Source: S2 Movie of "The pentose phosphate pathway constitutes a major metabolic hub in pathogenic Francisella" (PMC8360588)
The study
The authors inactivate genes of the pentose phosphate pathway, a sugar-processing pathway, in the bacterium Francisella novicida, and test how the mutants behave in culture, in macrophages and in flies.

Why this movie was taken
It is one of five movies, one per bacterial strain (wild type and four mutants). Here J774.1 cells, a mouse macrophage-like line, were infected with the rpiA mutant (a transposon insertion in the gene for ribose 5-phosphate isomerase) at 100 bacteria per cell, in high-glucose medium. After 1 h the cells were washed, and gentamicin was kept in the medium against extracellular bacteria. Grey: phase image of the cells. Red: macrophage nuclei (mKate2). Green: bacteria constitutively expressing GFP. Single panel, IncuCyte S3, 20X objective, one image every 20 min for 48 h. The printed clock appears to be hours:minutes; 00:00 is probably just after the washes. Scale bar 200 µm.

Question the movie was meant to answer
What happens over 48 h to the green bacterial signal (when, where and in how many cells) and to the macrophages?

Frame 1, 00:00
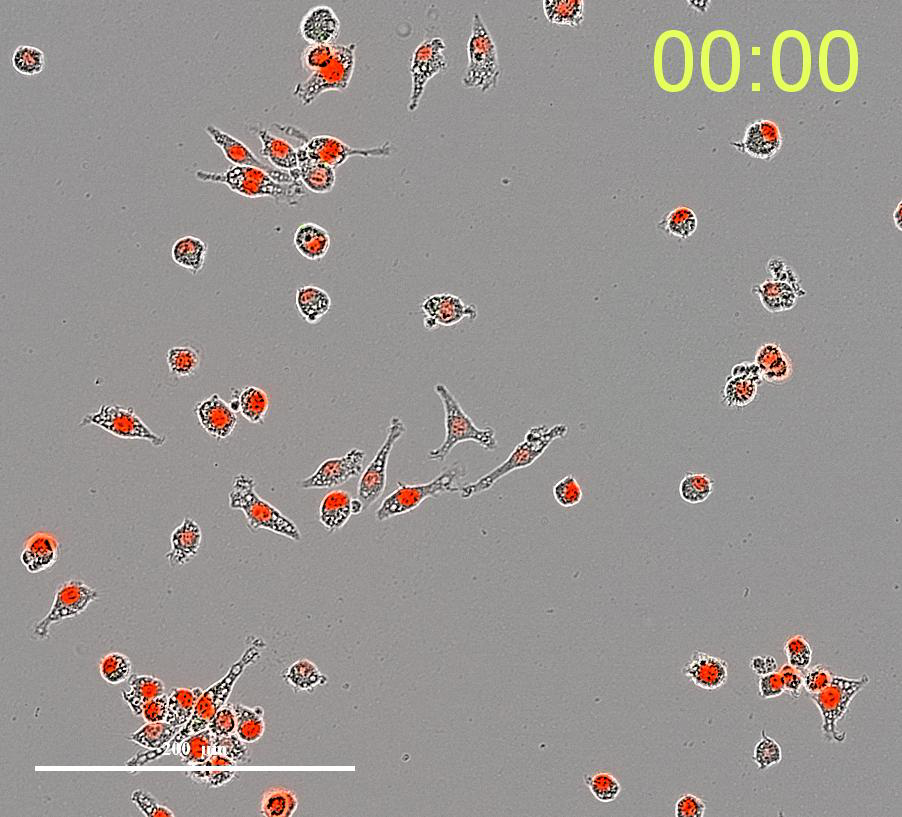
The system is a pair of organisms: J774.1 macrophages, which engulf and digest microbes, and *Francisella novicida*, which survives by avoiding digestion. In other work, *Francisella* is taken up into a phagosome, breaks out within the first hours and multiplies in the cytosol, until the host cell dies. That growth must be fed from host nutrients. Ribose 5-phosphate isomerase interconverts ribulose 5-phosphate and ribose 5-phosphate, the sugar used for nucleotides, so the rpiA insertion tests whether the bacterium can still multiply inside cells without this step. Gentamicin suppresses growth outside cells, so a rising GFP signal within macrophages should mainly report intracellular multiplication.

The macrophages are now sparse and mostly look intact, with mKate2 confined largely to compact nuclei of varying brightness. Some are spread, with long processes gripping the substrate; many others are round, perhaps still attaching or recovering from the washes. Their cytoplasm is full of granules and clear vacuoles, consistent with active endocytosis but not proof of infection. Almost no GFP is visible, apart from a doubtful trace at the edge of one or two round cells. Internalised bacteria are probably too few per cell to detect at this magnification, so uptake itself cannot be judged yet.

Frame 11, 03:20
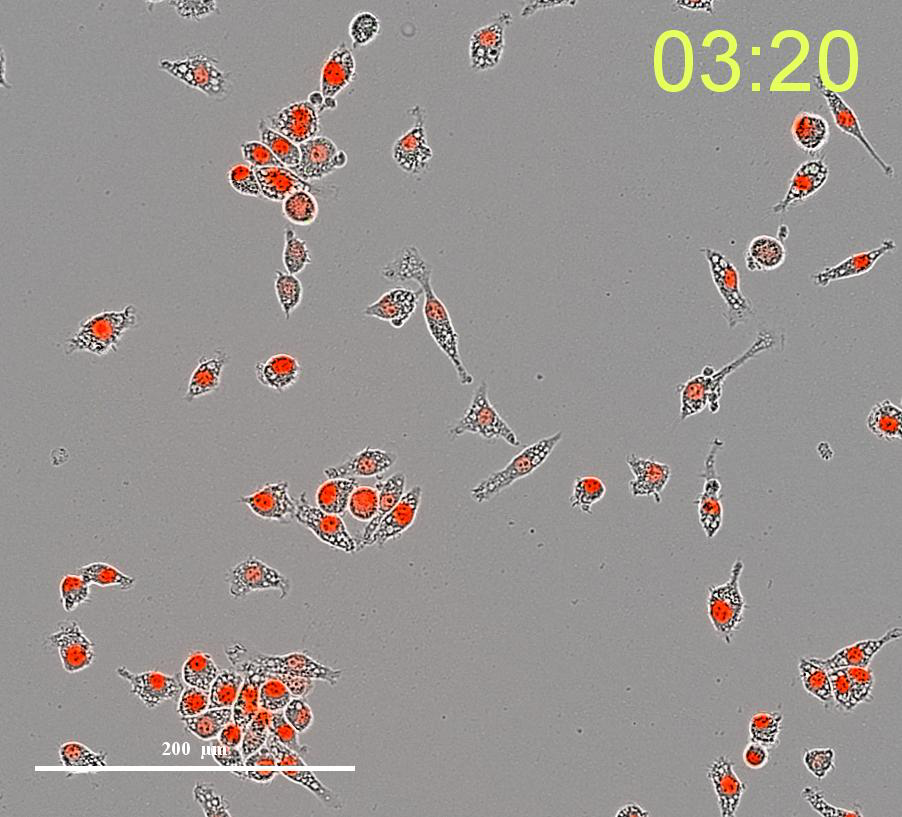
The macrophages are recovering from the washes and behaving like a healthy, motile population. Many cells that were round have flattened and put out processes, supporting the idea that they were still re-attaching. They crawl about and gather into clusters, which needs a working actin cytoskeleton, and no wave of lysis or detachment is visible.

Some are probably dividing. Near the large lower cluster, one cell rounded up by 01:20 with mKate2 spread through it, as expected when the nuclear envelope breaks down, and two adjacent compact cells lay there by 02:20. A round cell with similarly broad mKate2 now sits in the central group and may be in mitosis.

GFP shows no sustained rise in any cell. The pale, mKate2-poor round cell that carried a doubtful trace at 00:00 left the field by 01:40, so its fate could not be followed; a similar pale round cell is now entering at the same place above the upper cluster, without clear GFP. Even wild-type *Francisella* may be only leaving the phagosome or starting cytosolic growth this early, so the silence cannot yet separate an rpiA growth defect from normal delay, poor uptake or killing.

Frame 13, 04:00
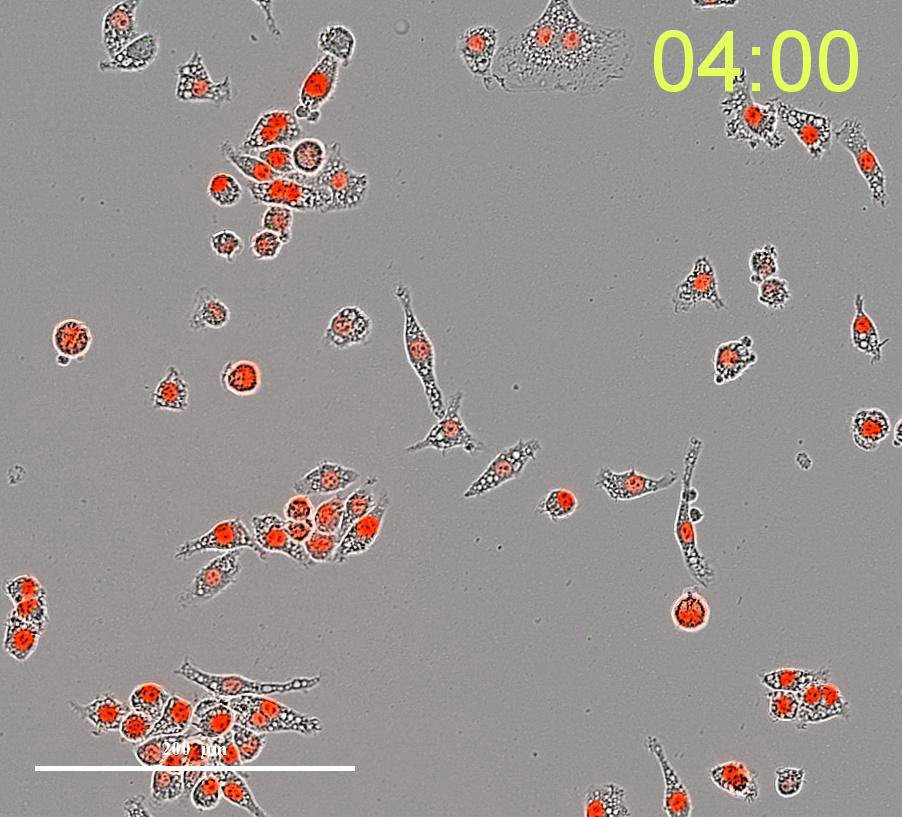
The macrophages are actively dividing, so bacterial exposure has not stopped the host cell cycle. The round cell in the central group, suspected of mitosis at 03:20, had split into two by 03:40, and both daughters have since begun to flatten, with mKate2 gathering again into nuclei. Its neighbour rounded up at 03:40 and is now a pair of small round cells. Similar pairs replaced round cells below the upper cluster and in the sparse group across the field. Other round cells with broad mKate2 are probably entering mitosis, so rounding here mostly need not signal death.

One very broad, thinly spread cell at the field's edge appears to hold two nuclei, perhaps from failed cytokinesis or fusion, though two overlapping cells remain possible.

GFP is still limited to doubtful specks, with no cell filling. Division would also dilute any non-growing bacteria between daughters, but it is too early to say whether the mutant is failing to multiply or merely delayed.

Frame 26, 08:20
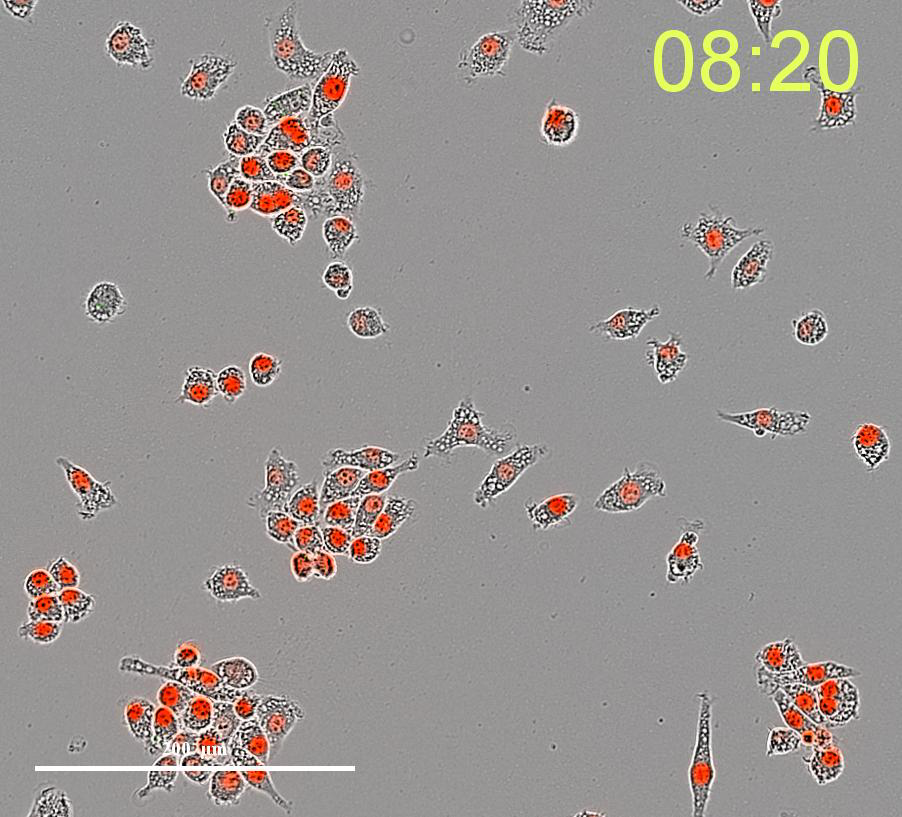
The macrophages keep proliferating, so eight hours after the washes the rpiA mutant has not visibly stopped host growth. In the central cluster, one pair of daughters appeared by 06:00, and another cell is now in cytokinesis at the lower edge, its cleavage furrow separating two mKate2 masses. The small group at the field's edge grew from three cells to five after one of its cells rounded up. Division and crawling together are making the islands larger and tighter.

One death is likely: in the lower cluster opposite, small shrunken bodies with concentrated mKate2 suggest apoptotic fragmentation. An isolated event like this can be ordinary turnover.

GFP remains sparse, but one host stands out. The pale, mKate2-poor macrophage above the upper cluster has carried a few specks in several frames since 04:20; it flattened, crawled down and has been part of the cluster's upper edge since about 07:00, still faintly specked. This suggests that it holds a few bacteria, although autofluorescence cannot be excluded at this intensity. Another solitary pale cell and the lower cluster's edge show weaker, intermittent specks. No host cell is filling with GFP, so the mutant shows no productive replication yet, although a long delay remains possible.

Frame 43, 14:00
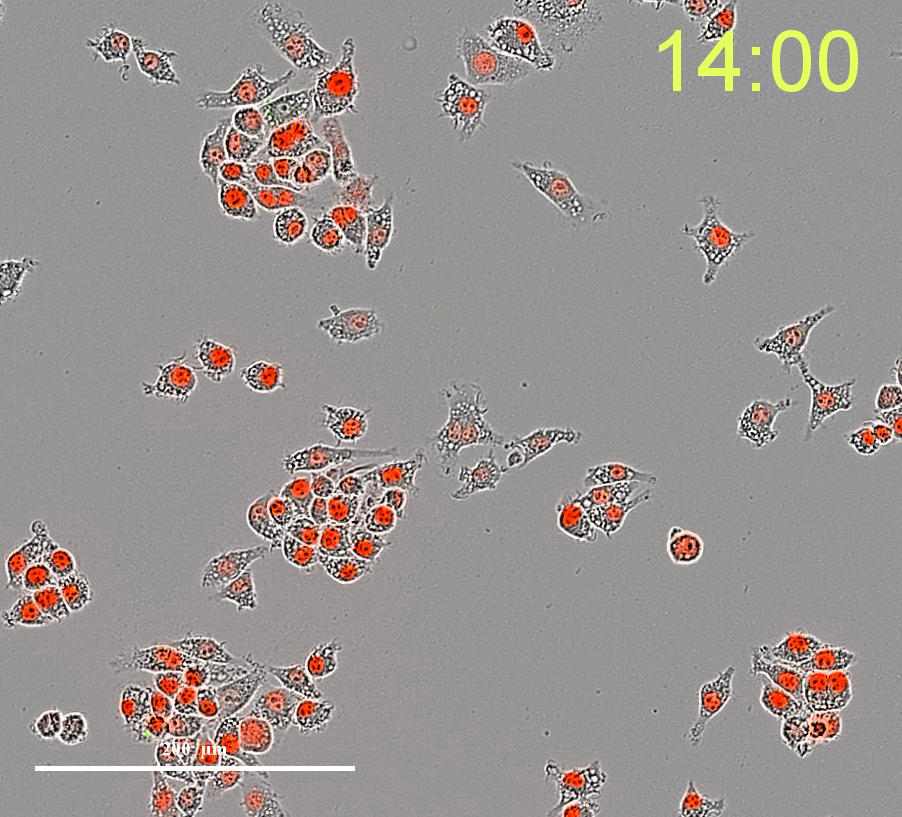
The macrophages are still dividing faster than they are lost, so at 14 h the rpiA mutant has not halted host proliferation. A solitary spread cell between the clusters rounded up by 13:00 and is now two flattening daughters. A neighbour at the field's edge went from one spread cell to a round pair in the same hour. The central island has gained several tightly packed cells, and an isolated round cell with broad mKate2 is probably entering mitosis. The fragments of the probable apoptotic cell dispersed without a spreading zone of death.

GFP now shows some persistence: specks have recurred at one edge of the lower cluster, and the pale upper-cluster host seen at 08:20 still carries its specks, which were most conspicuous as a small clump at 12:00 and then spread out again. This suggests a few bacteria, or GFP remaining from dead ones, rather than a cell filling with growing bacteria, although slow replication in the upper cell cannot be excluded. The lone speckled cell crawled to the field's edge without brightening. In the wild-type movie of this study, a few hosts already hold large bright masses of bacteria by this time, so simple delay of the normal course is becoming less likely.

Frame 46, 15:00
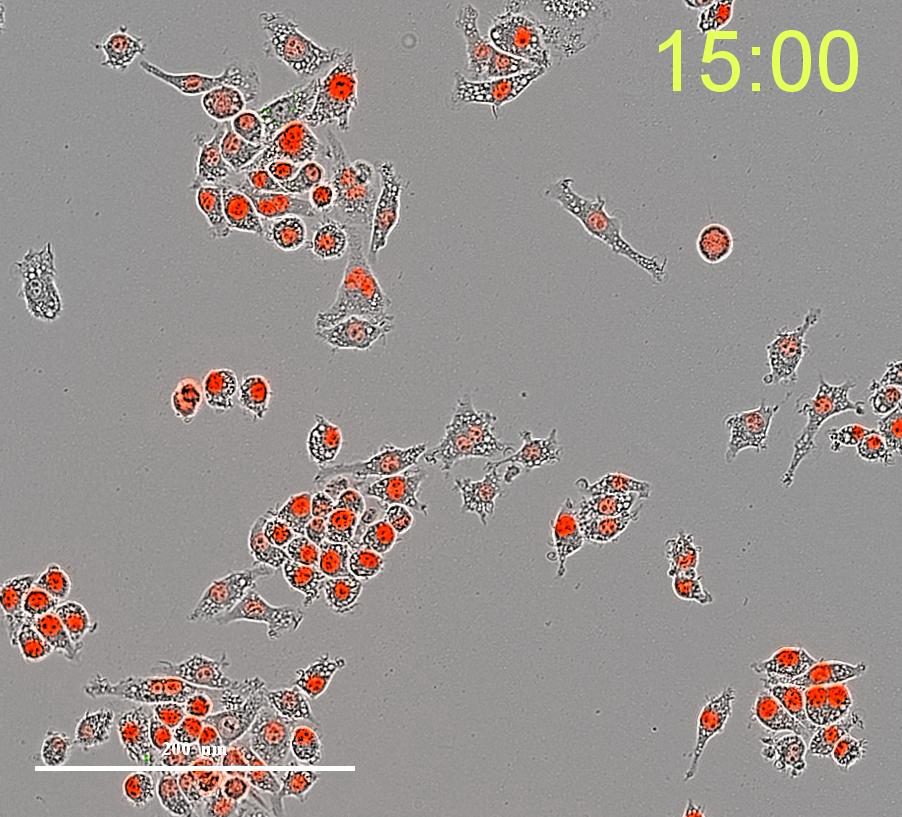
The macrophages are now passing through several divisions within a single hour, so the rpiA mutant is not measurably slowing their cell cycle. The isolated round cell suspected of mitosis at 14:00 had split by 14:20, and its daughters have already re-flattened. A spread cell in the upper group rounded by 14:20, became two by 14:40, and its daughters are now spreading. Two other cells drew in their processes and rounded, with mKate2 spread through them as expected after nuclear envelope breakdown. One of these, in the trio, is now elongating with uneven mKate2, perhaps in anaphase. The pale pair beside the lower cluster is flattening, so it was probably newly divided rather than dying.

GFP persists as specks in the same upper-cluster cell and at the same edge of the lower cluster, where they shift position without lasting brightening. Both hosts stay intact. This fits a few bacteria held in check, or dead ones with residual GFP, better than exponential cytosolic growth.

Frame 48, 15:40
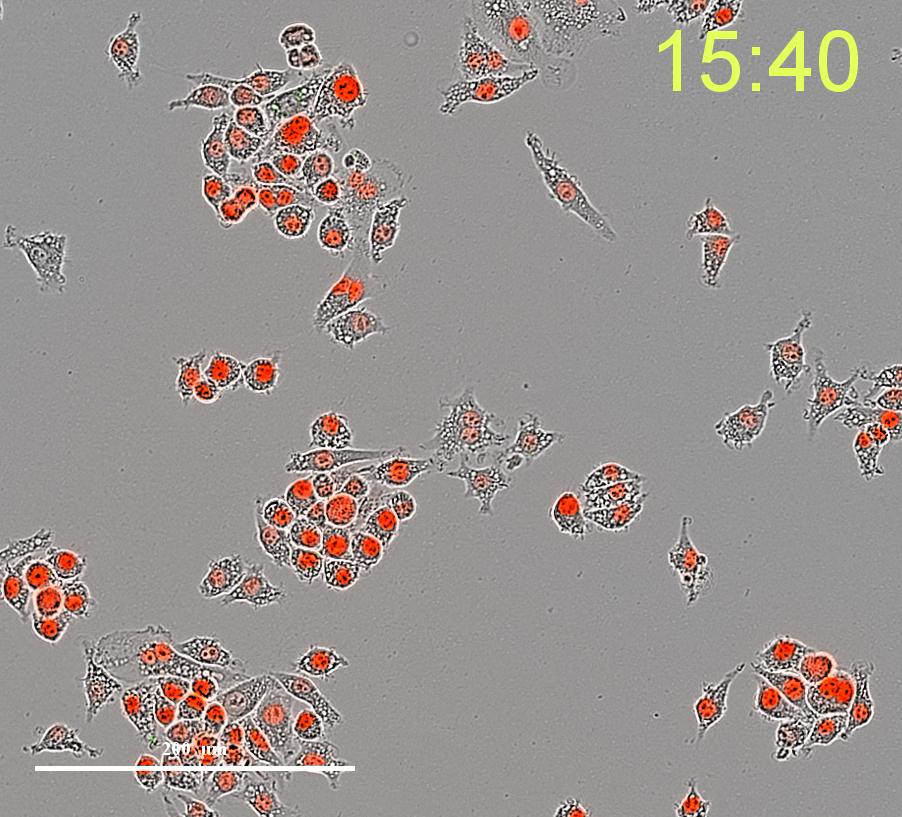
The macrophages complete the divisions that were under way and start new ones, so the mutant still does not visibly restrain their cell cycle. The elongating cell in the trio had separated into two daughters by 15:40, supporting the earlier anaphase reading. The solitary round cell divided by 15:20, and both daughters are already spreading. At the top of the upper cluster, a spread cell rounded by 15:20 and is now a round pair, while another at the cluster's lower edge is pinching in two with mKate2 in both halves. Rounded cells with broad mKate2 in the central island and the lower group across from it are probably entering mitosis.

GFP remains a scatter of specks in the same upper-cluster cell, now a little more dispersed, and a fainter trace at the lower cluster's edge. Vesicle transport or host movement could redistribute bacteria or their debris this way. Neither host fills with GFP or lyses, so there is still no sign of productive replication.

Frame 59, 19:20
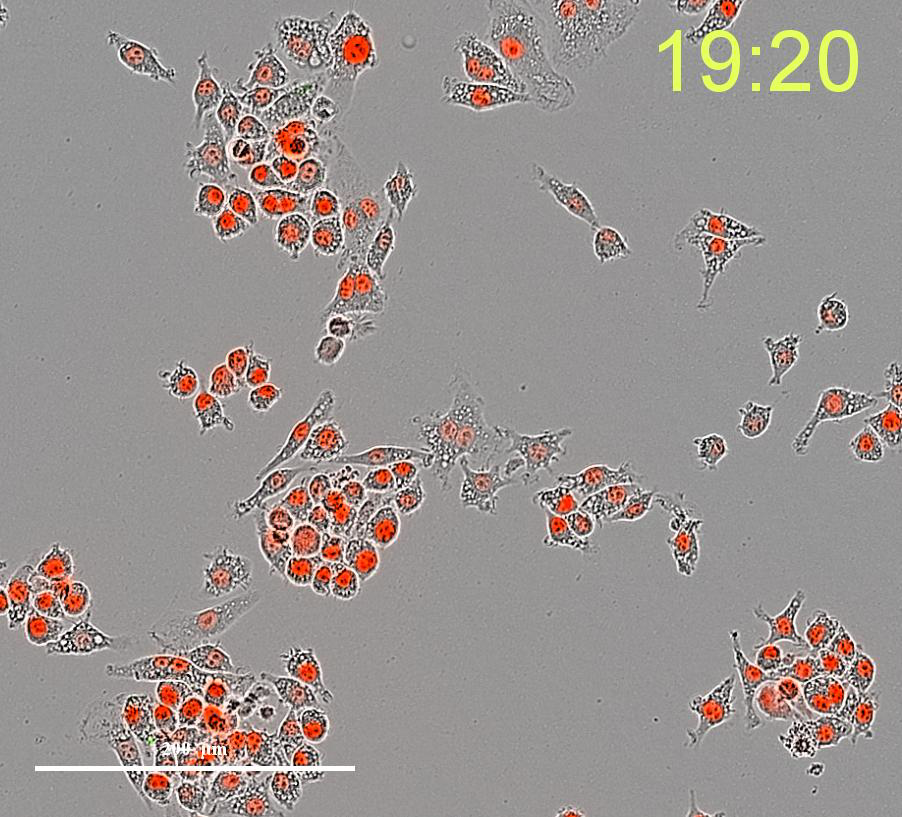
The macrophages are still proliferating faster than they are lost, so at 19 h the rpiA mutant leaves their growth machinery working. Two neighbouring cells near the far small group rounded and divided by about 17:20, and their four progeny have separated. The solitary spindle-shaped cell rounded by 18:40 and is now two daughters, while the cell at the foot of the upper cluster has just become a round pair. The island across from the lower cluster has grown from about ten cells to about fifteen.

A few cells are probably dying. One knobbly, mKate2-poor cell at that island's edge resembles apoptotic blebbing, and a pale cell in the lower cluster rounded before small dark bodies appeared in its place, although an abnormal division could explain these. Neither site shows a GFP burst.

GFP specks persist in the same upper-cluster host and at the lower cluster's edge without filling a cell. A few surviving bacteria or stable GFP in dead ones both fit; sustained exponential replication does not.

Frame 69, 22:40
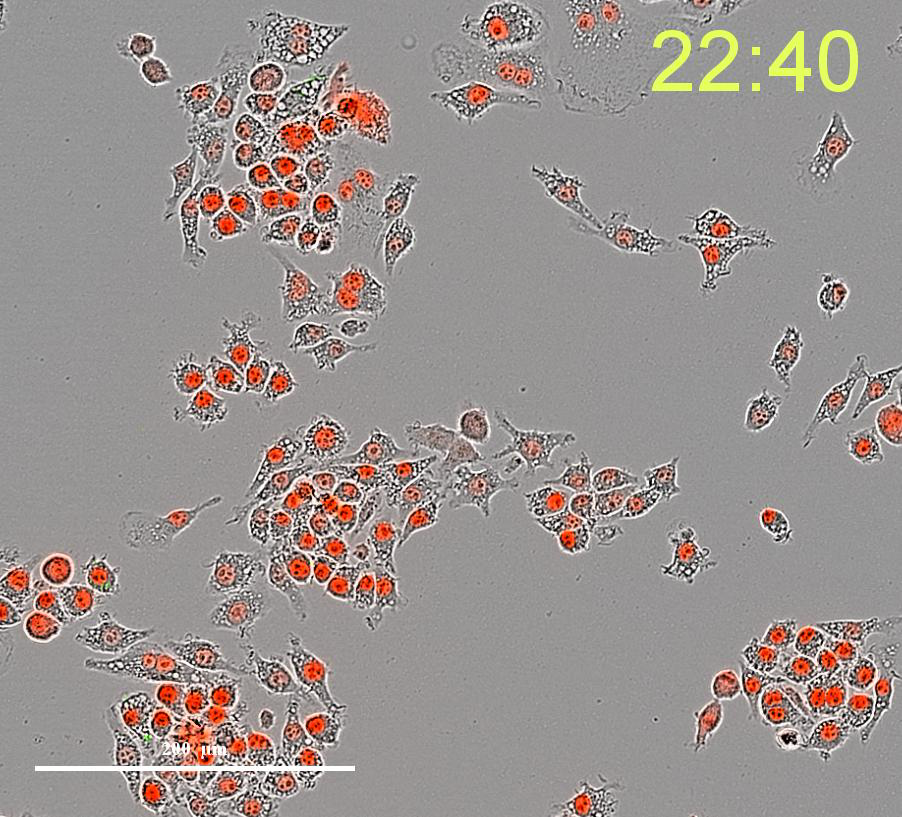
The macrophages keep dividing and crawling, so at nearly 23 h the rpiA mutant has still not collapsed the host population. In the central island, round cells with broad mKate2 divided at about 20:20, and their progeny soon flattened into a looser, larger island. The solitary spindle cell by the upper cluster rounded at 22:20 and is now a pair.

One large, strongly mKate2-positive cell of that cluster behaved differently. It rounded at 21:40, yet by 22:40 it is one ragged, flattened body with diffuse mKate2. This may be failed division, membrane damage or death, but no GFP burst accompanies it. The knobbly cell at the opposite island's edge has condensed into a dark remnant, strengthening the earlier reading of death.

GFP specks persist in the upper and lower clusters, and new specks mark one intact cell in the small group at the field's edge. They could be early growth, or bacteria or debris brought into view; later frames must show whether they brighten. Productive replication remains unproven.

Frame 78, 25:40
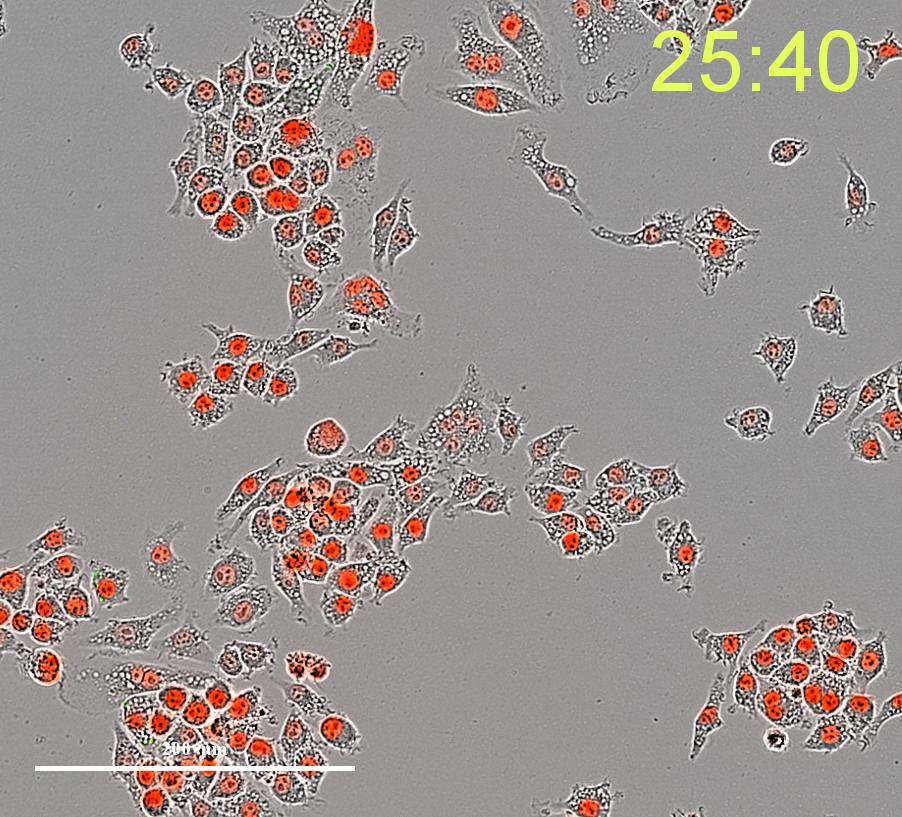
The macrophages continue to divide almost 26 h after the washes, but a few cells probably copy their nuclei without separating. The round cells in the group at the field's edge divided by 23:20, and a solitary spread cell across the field rounded at 24:00, was a pair by 24:40 and is now two separated cells. By contrast, the binucleate cell below the upper cluster rounded into several lobes at 24:40, then re-flattened as one cell with several nuclei, so cytokinesis probably failed. A lobed cell above the lower cluster, round at 25:20, may be dividing abnormally or blebbing.

The ragged upper-cluster cell from 22:40 has re-spread with concentrated mKate2, so the suspicion of death was probably wrong; failed division fits better. Nothing ties these failures to infection, since no GFP fills these cells.

GFP specks in the small edge group have stayed with the same intact host, shifting around it without clearly brightening. Those in the other two clusters remain sparse, so three hours of observation weaken the early-growth reading.

